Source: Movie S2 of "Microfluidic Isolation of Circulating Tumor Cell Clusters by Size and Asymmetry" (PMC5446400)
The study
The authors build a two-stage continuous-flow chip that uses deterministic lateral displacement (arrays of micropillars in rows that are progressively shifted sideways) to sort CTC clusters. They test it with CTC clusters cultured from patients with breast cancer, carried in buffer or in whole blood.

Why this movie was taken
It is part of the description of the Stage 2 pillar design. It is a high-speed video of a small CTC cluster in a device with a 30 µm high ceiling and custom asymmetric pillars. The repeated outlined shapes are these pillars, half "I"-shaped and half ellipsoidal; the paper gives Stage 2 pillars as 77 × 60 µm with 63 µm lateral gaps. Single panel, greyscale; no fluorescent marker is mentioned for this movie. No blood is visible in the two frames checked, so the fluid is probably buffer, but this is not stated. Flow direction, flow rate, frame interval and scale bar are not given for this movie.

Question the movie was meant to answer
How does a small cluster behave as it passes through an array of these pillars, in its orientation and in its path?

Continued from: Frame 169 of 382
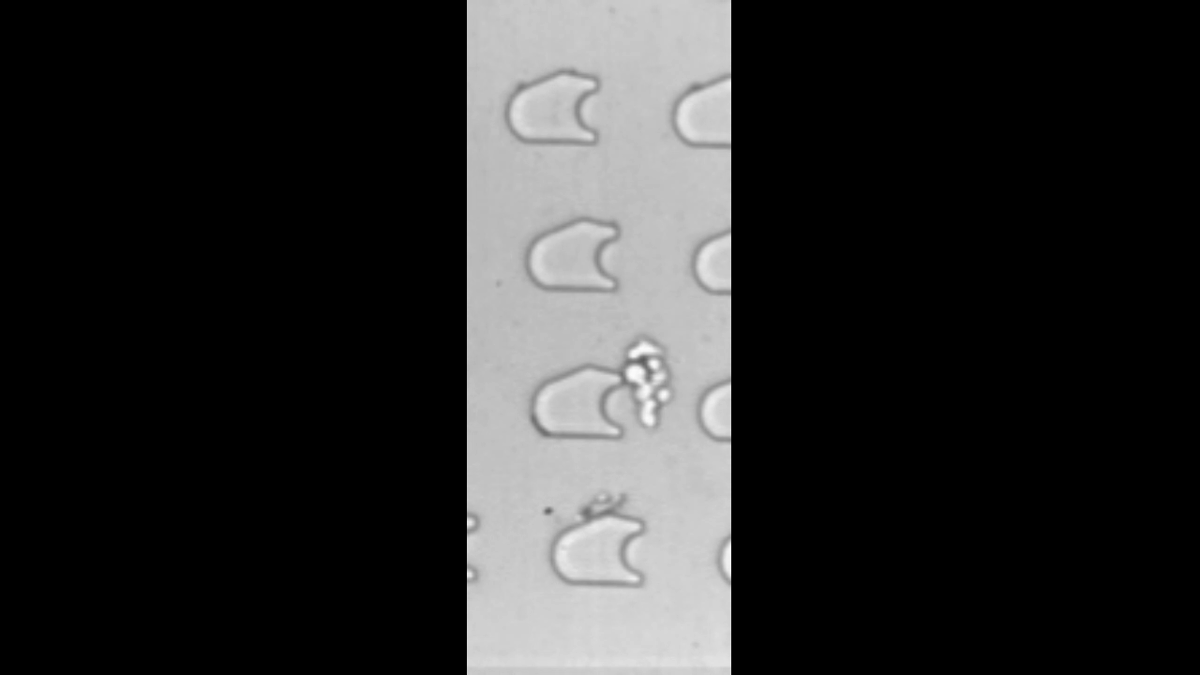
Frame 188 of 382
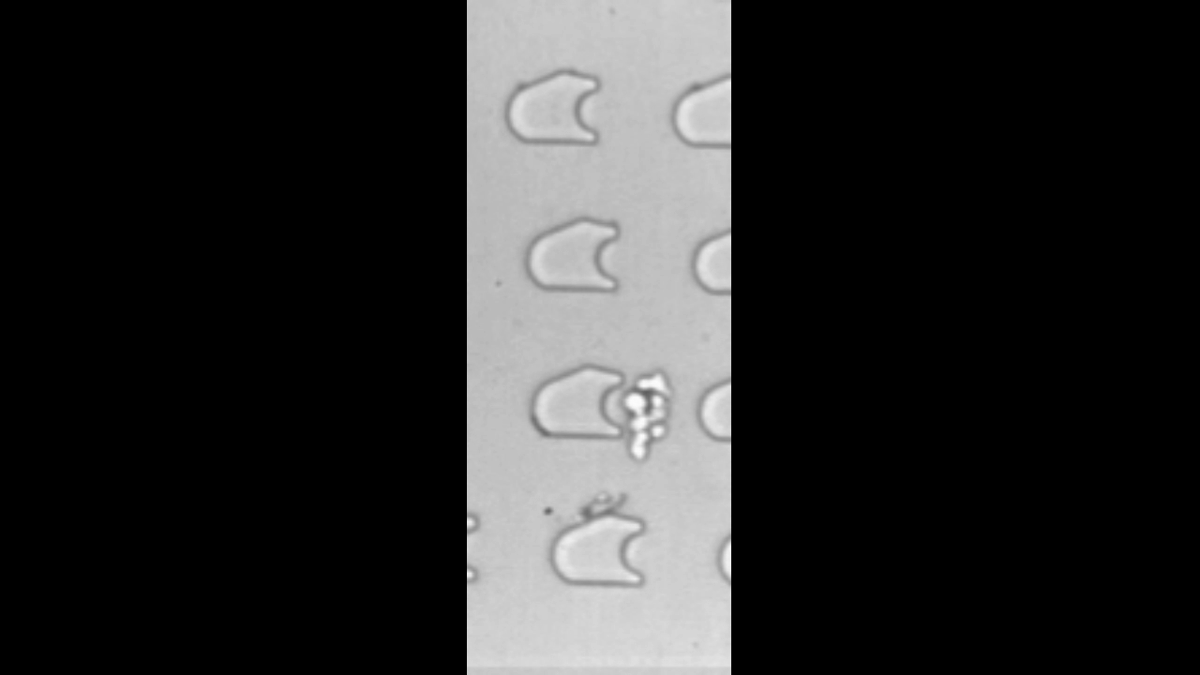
The cluster has slipped off the third pillar's upstream tip and is passing its concavity lengthwise and intact. In one step it advanced about 28 µm with almost no sideways shift of its centre, so any hold there was brief. It also turned roughly 15°, the rear cells swinging gap-ward and the leading cells toward the pillar side. This is the same sense as the earlier tumbling, as expected if mid-gap flow outruns flow near the pillar.

Unlike at the second pillar, the leading cells have already passed the downstream tip, so they did not lodge there. The nearly aligned cluster probably bridged the concavity: the large body now faces its mouth while an inner cell lies very close to the downstream tip. Neighbours persist, but the rear cap leans gap-ward, through flexing or slight rolling.

The fourth pillar's tip, offset about 17 µm gap-ward, now lies almost in line with the leading cells and only slightly pillar-side of the cluster's centre, so bump or zigzag is again undecided.

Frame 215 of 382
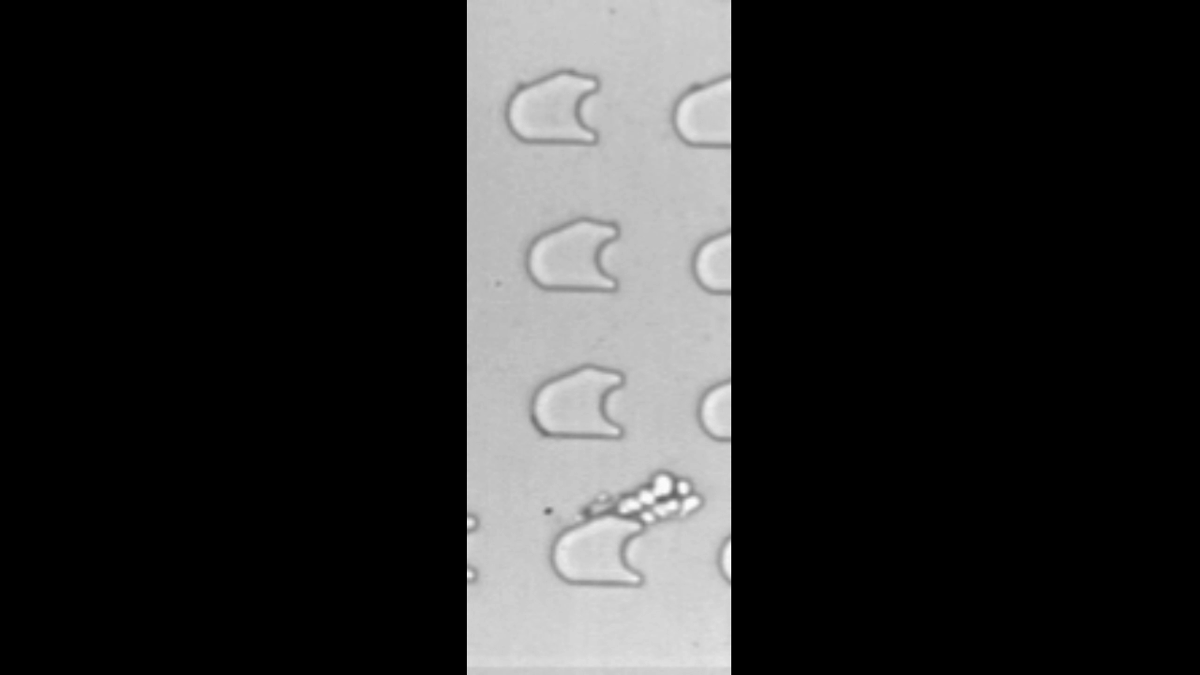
The cluster has run end-on into the fourth pillar and is swinging almost broadside across its upstream side. As it left the third pillar, its leading cells veered pillar-ward and met the free strand of the lodged material, which no longer stands out separately. They then settled beside that material on the pillar's upstream face while the rear swung gap-ward and downstream, turning the long axis roughly 65°. Slow flow at the face and faster gap flow probably drove this turn; snagging or sticking on the material may have added to it, so the pillar's shape alone need not explain it.

The rear cap has opened into separate bodies beside the large body, so those contacts flexed without breaking; the two rows persist and no cell is lost.

The centre advanced about 70 µm and moved roughly 11 µm gap-ward. Most of the cluster now lies on the gap side of the fourth pillar's tip, favouring another bump, but its inner end has yet to clear the pillar.

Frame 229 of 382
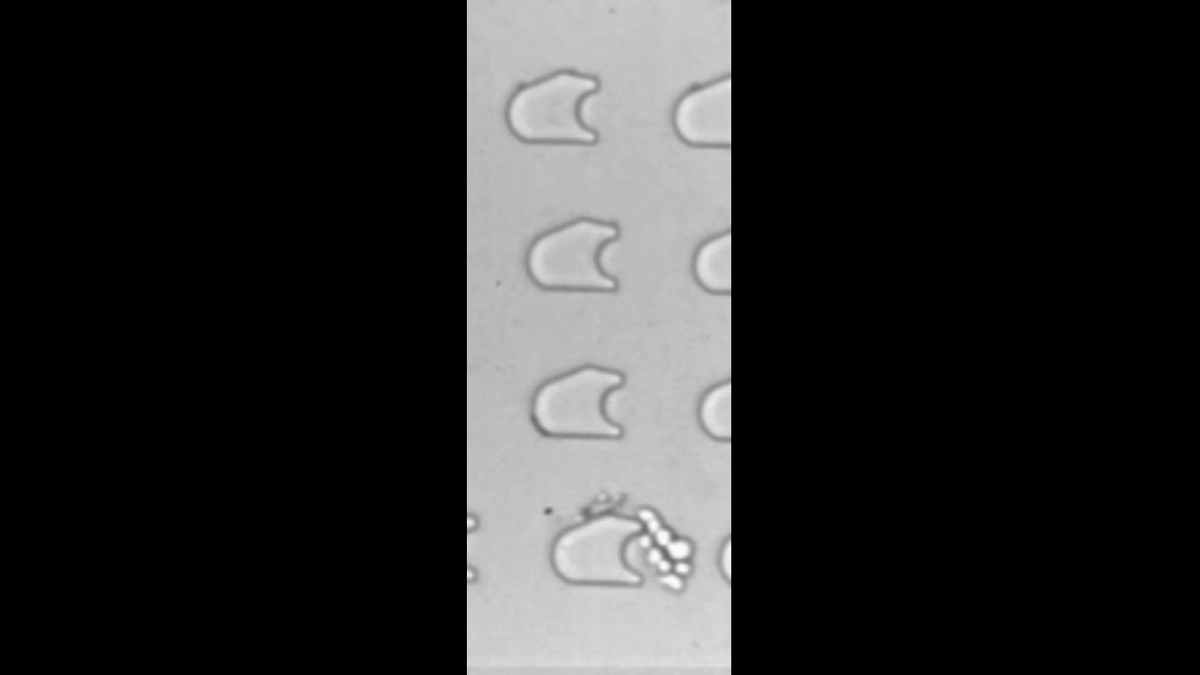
The cluster has folded around the fourth pillar's upstream tip and swung into the gap, making this another bump and bringing it through one full turn. Its long axis turned about 70–75° in two steps. First its free end moved downstream while the inner row slipped beneath the tip and the outer row stayed above it, so the tip sat between the rows. The cluster then pulled away from the lodged material and turned further. The tip probably held the inner end back while gap flow pulled the far end on.

The tapered cell leads again and the large body faces mid-gap, almost the pose the cluster had beside the first pillar. Apart from one brief reversal at the second pillar, it has rolled in one sense throughout, with the gap side moving ahead of the pillar side. In other arrays, I-shaped posts likewise make non-spherical cells rotate, which raises their effective size (PMC4785430).

The material's strand reappears with no obvious cell left behind, so any sticking was temporary. The two rows spread at the tip but stay joined, so the contacts flex without visible loss; rolling could also alter which cells are distinct.

The centre advanced about 45 µm and moved roughly 5 µm gap-ward. Almost the whole cluster is now on the gap side, though its inner end still straddles the tip.

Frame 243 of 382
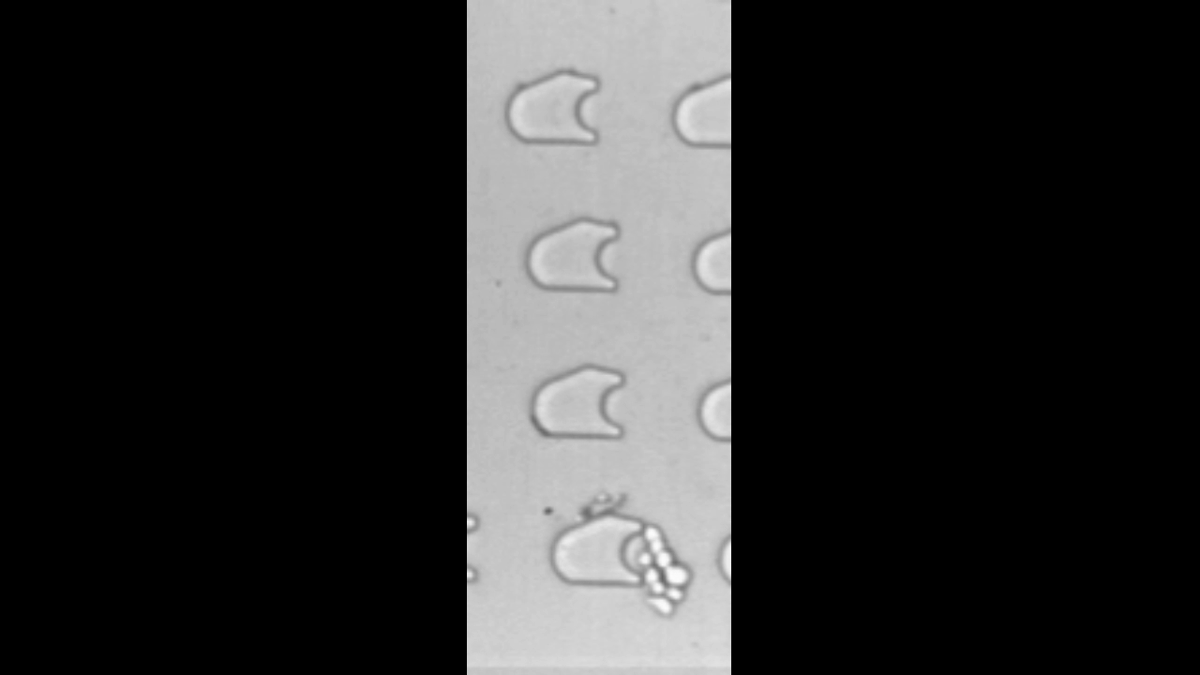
The cluster has pulled its last cells off the fourth pillar's upstream tip and now passes its concavity nearly lengthwise, effectively completing the bump. In one step it advanced about 18 µm. The outer-row cell that had lain upstream of the tip slid around it into the gap, so the tip no longer sits between the rows.

The large body on the mid-gap side moved about 22 µm, while the cells nearest the pillar moved about 15–18 µm. This turned the cluster roughly 13° toward the flow in the same sense as its earlier tumbling, as shear from faster mid-gap flow would do; drag at the tip may have helped.

The inner row now bridges the concavity: its dim upstream cell faces the mouth, while the next cell lies against or just off the downstream tip. Neighbours persist and no cell is lost, so the contacts survived being straddled. The centre drifted only 2–3 µm pillar-ward, too little to undo the bump, and the leading cells have already passed the downstream tip, making lodging there less likely.

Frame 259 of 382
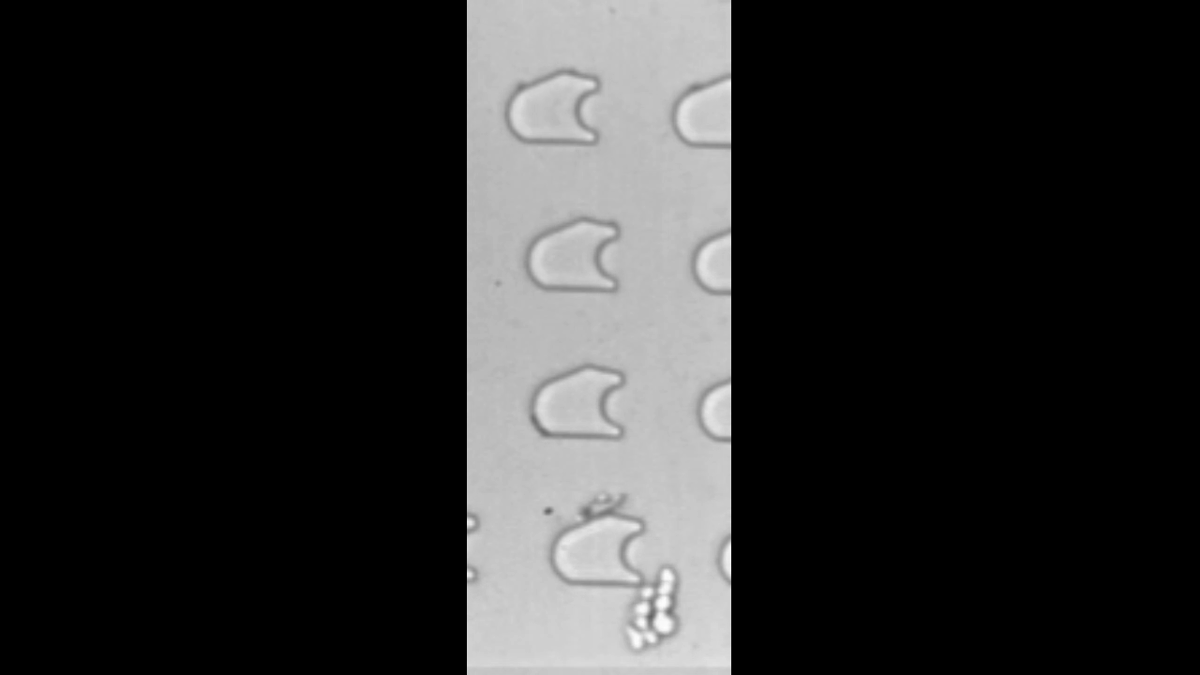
The cluster has cleared the fourth pillar and is still tumbling as it enters the open space behind it. Its centre advanced about 33 µm in two similar steps, so the downstream tip did not noticeably stall it. The large mid-gap body moved about 41 µm downstream but the inner-row cells only 27–29 µm. This turned the long axis roughly 35°, from under 10° on one side of the flow to about 25° on the other. The leading cells swung pillar-ward and the rear gap-ward, as shear would produce; drag as the inner row passed beside the tip may have added to it.

Both rows turned together with little rearrangement, so the cluster again behaves as a nearly rigid body away from firm contact.

The centre drifted about 7 µm pillar-ward, probably because flow closes in behind the pillar. This more than offsets the last gap-ward shift, but the pillar was passed on the gap side, so the bump stands. No fifth row appears about 124 µm further on, where the array's regular spacing would place it, so this is probably the last row here.

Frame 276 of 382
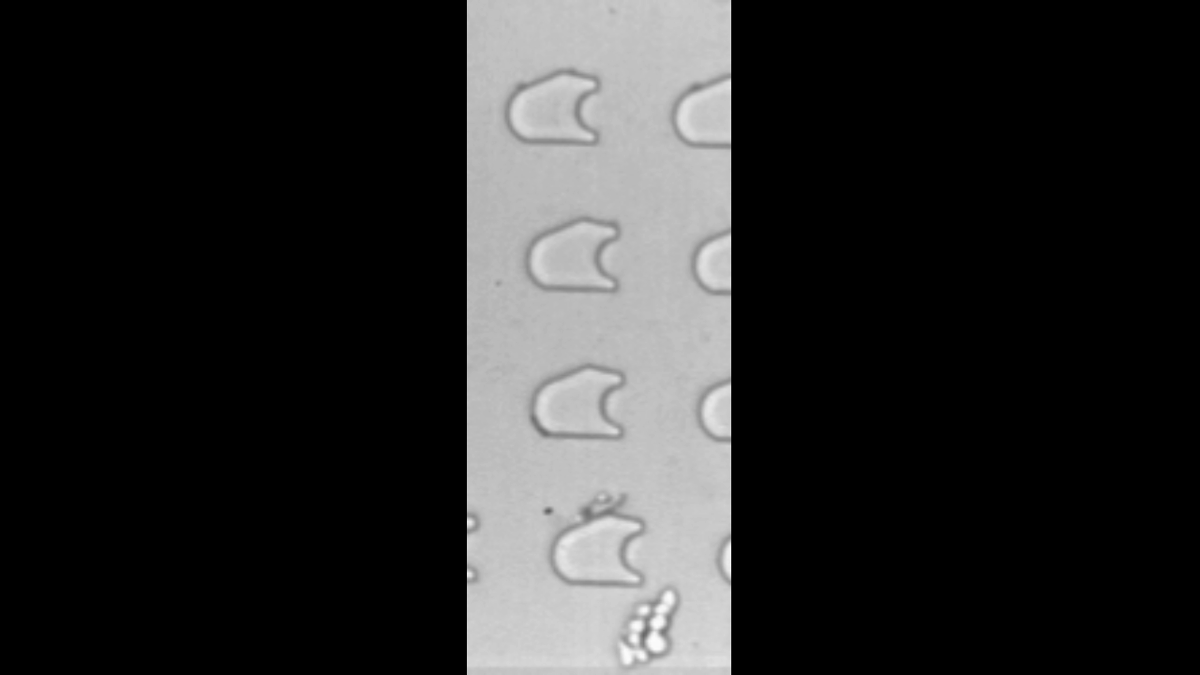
The cluster is drifting into the space behind the fourth pillar, still tumbling but now with no wall beside it. In a single step it advanced about 16 µm. The rear cell and large body of the mid-gap row moved roughly 17–21 µm, against 14–15 µm for the inner row, so the long axis turned another 10° or so in the same sense. Rotation continuing after the cluster has left the tip supports shear as sufficient to turn it. The turn is smaller than in the two previous steps, perhaps because drag at the tip has gone or shear weakens here.

Advance per step has hardly changed, so the cluster is not yet slowing.

Both rows keep their neighbours, and no cell is lost. The centre moved about 5 µm further pillar-ward, probably following streamlines that close behind the pillar. The leading cells now lie directly downstream of it. With no further row visible at the regular spacing, this drift probably no longer decides between bumping and zigzagging.

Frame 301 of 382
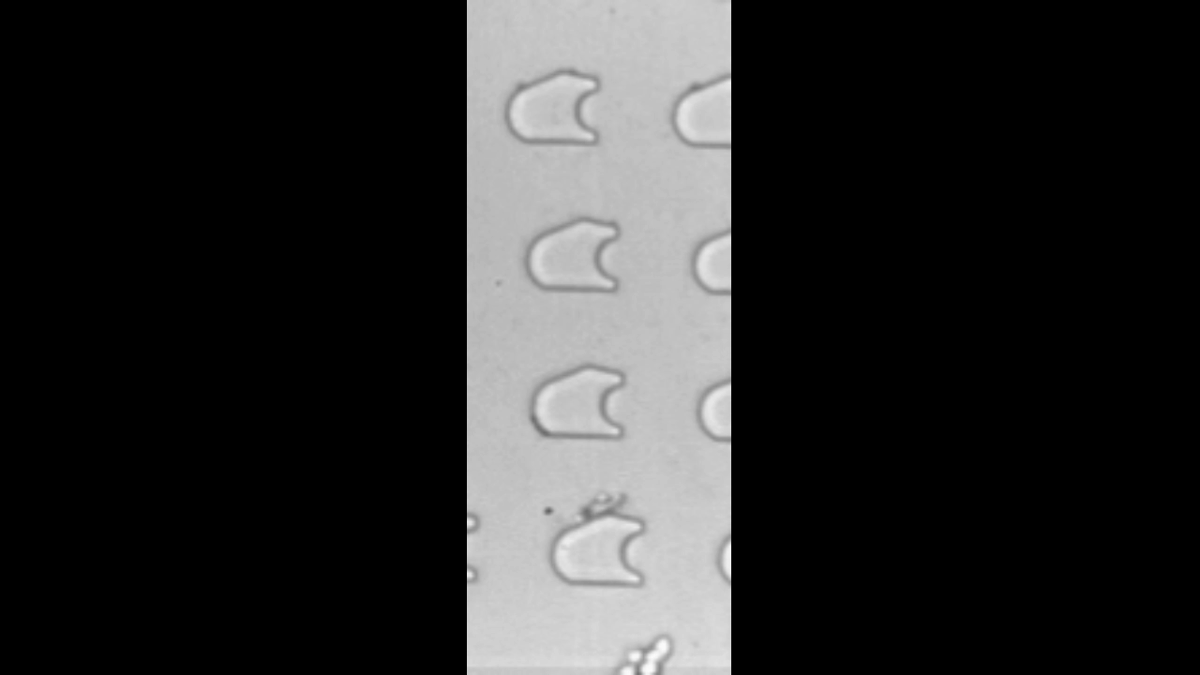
The cluster is slowing and drifting back behind the fourth pillar as it leaves view, with its leading half, including the large body, already gone. The rear cell of the mid-gap row, which had advanced about 18–19 µm per step, now moves about 15, then 13, then 13 µm. Flow spreading into open fluid beyond what is probably the last row would do this.

The visible cells moved about 5–8 µm pillar-ward, probably following streamlines that close behind the pillar. The two rows turned only about 7° more in the same tumbling sense, most of it in the first step, so rotation has nearly faded away from the wall, as expected if shear near pillars drives it.

The visible rear cells keep their neighbours, and nothing is left in the lane, so their contacts held. The cluster has passed all four visible pillars on the gap side.

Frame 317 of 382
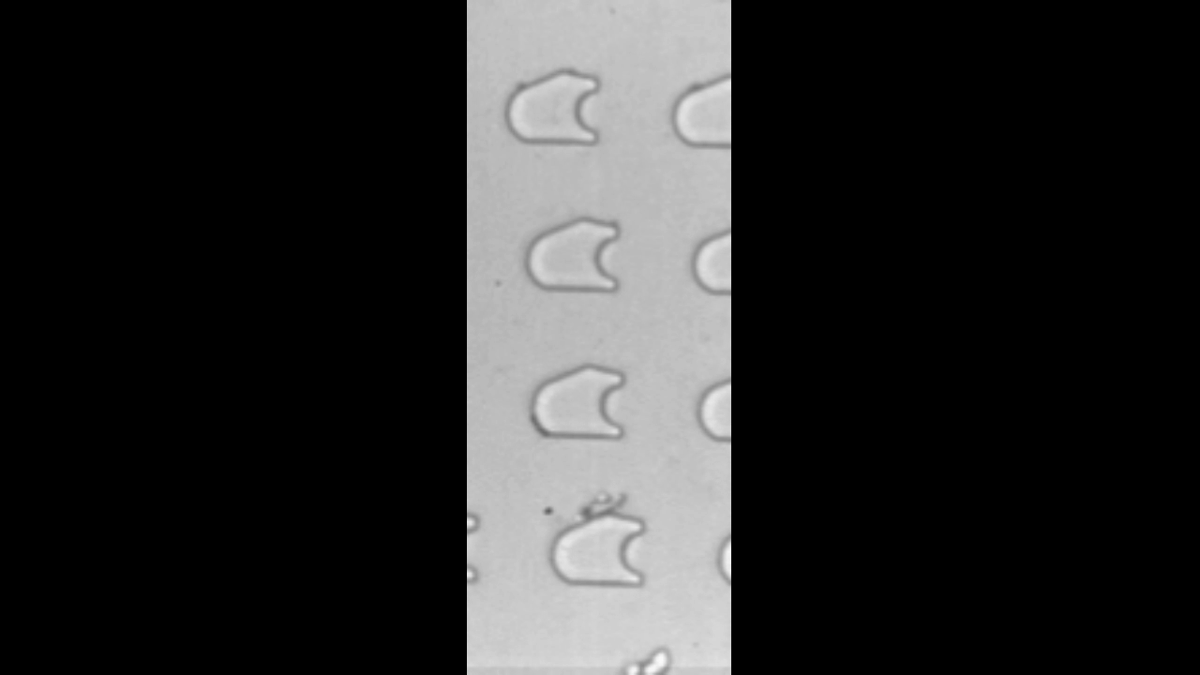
The cluster is coasting out of view at a steadier pace, still sliding slightly pillar-ward. Its two rearmost visible cells, one in each row, advanced about 11–13 µm in a single step, close to the last step of the previous interval. The slowing has therefore nearly levelled off, as expected if the cluster is now carried by wider, more uniform flow beyond the pillars rather than decelerating toward a stagnation point at an obstacle.

Those cells moved sideways by about 1.5–2 µm, much as in the steps before, so the pillar-ward drift has not stopped. The streamlines probably still close in behind the fourth pillar, although a slight tilt of the flow in the field could contribute. The inner-row cell is already at the edge of view, so too little remains to say whether the cluster is still turning.

The remaining cells keep their neighbours and no fragment trails behind, so the visible contacts still hold. With most of the cluster gone, its overall orientation cannot be judged.

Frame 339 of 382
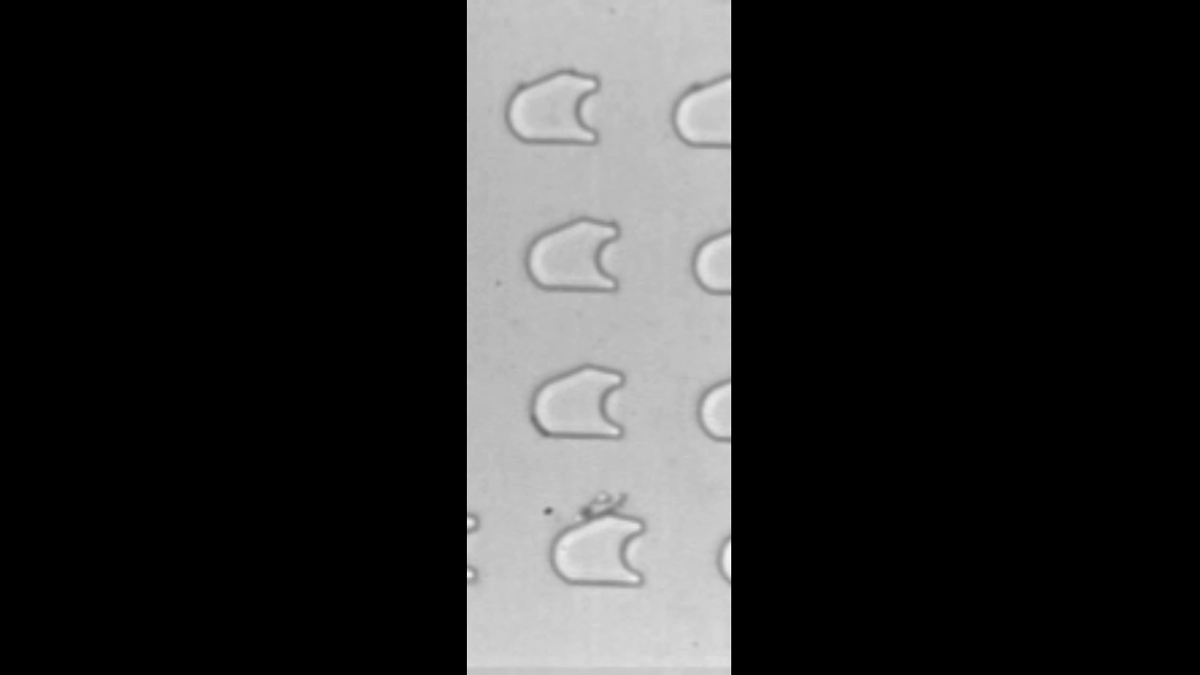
The cluster has now left the field, still coasting and with no visible cell shed behind it. Its last visible cell advanced about 11 µm per step, as before, and shrank to a trace at the edge of view before disappearing. It kept sliding pillar-ward by about 2 µm per step, so the drift behind the fourth pillar lasted as long as the cluster could be seen.

The emptied lanes and pillar tips hold no new cell or fragment, so the junctions probably survived every pivot, fold and hold at the pillars, although damage too fine to resolve cannot be excluded. The material on the fourth pillar looks unchanged, which again suggests that any sticking there was brief.

Over the visible array, the cluster rolled through more than one full turn yet passed all four pillars on the gap side. Beside each pillar its centre lay about 14–16 µm from the line of the tips, so it shifted sideways by about 37 µm, matching the pillars' roughly 38 µm total offset. That near-constant distance is what bumping predicts, but one cluster over four rows cannot establish that the path is general.

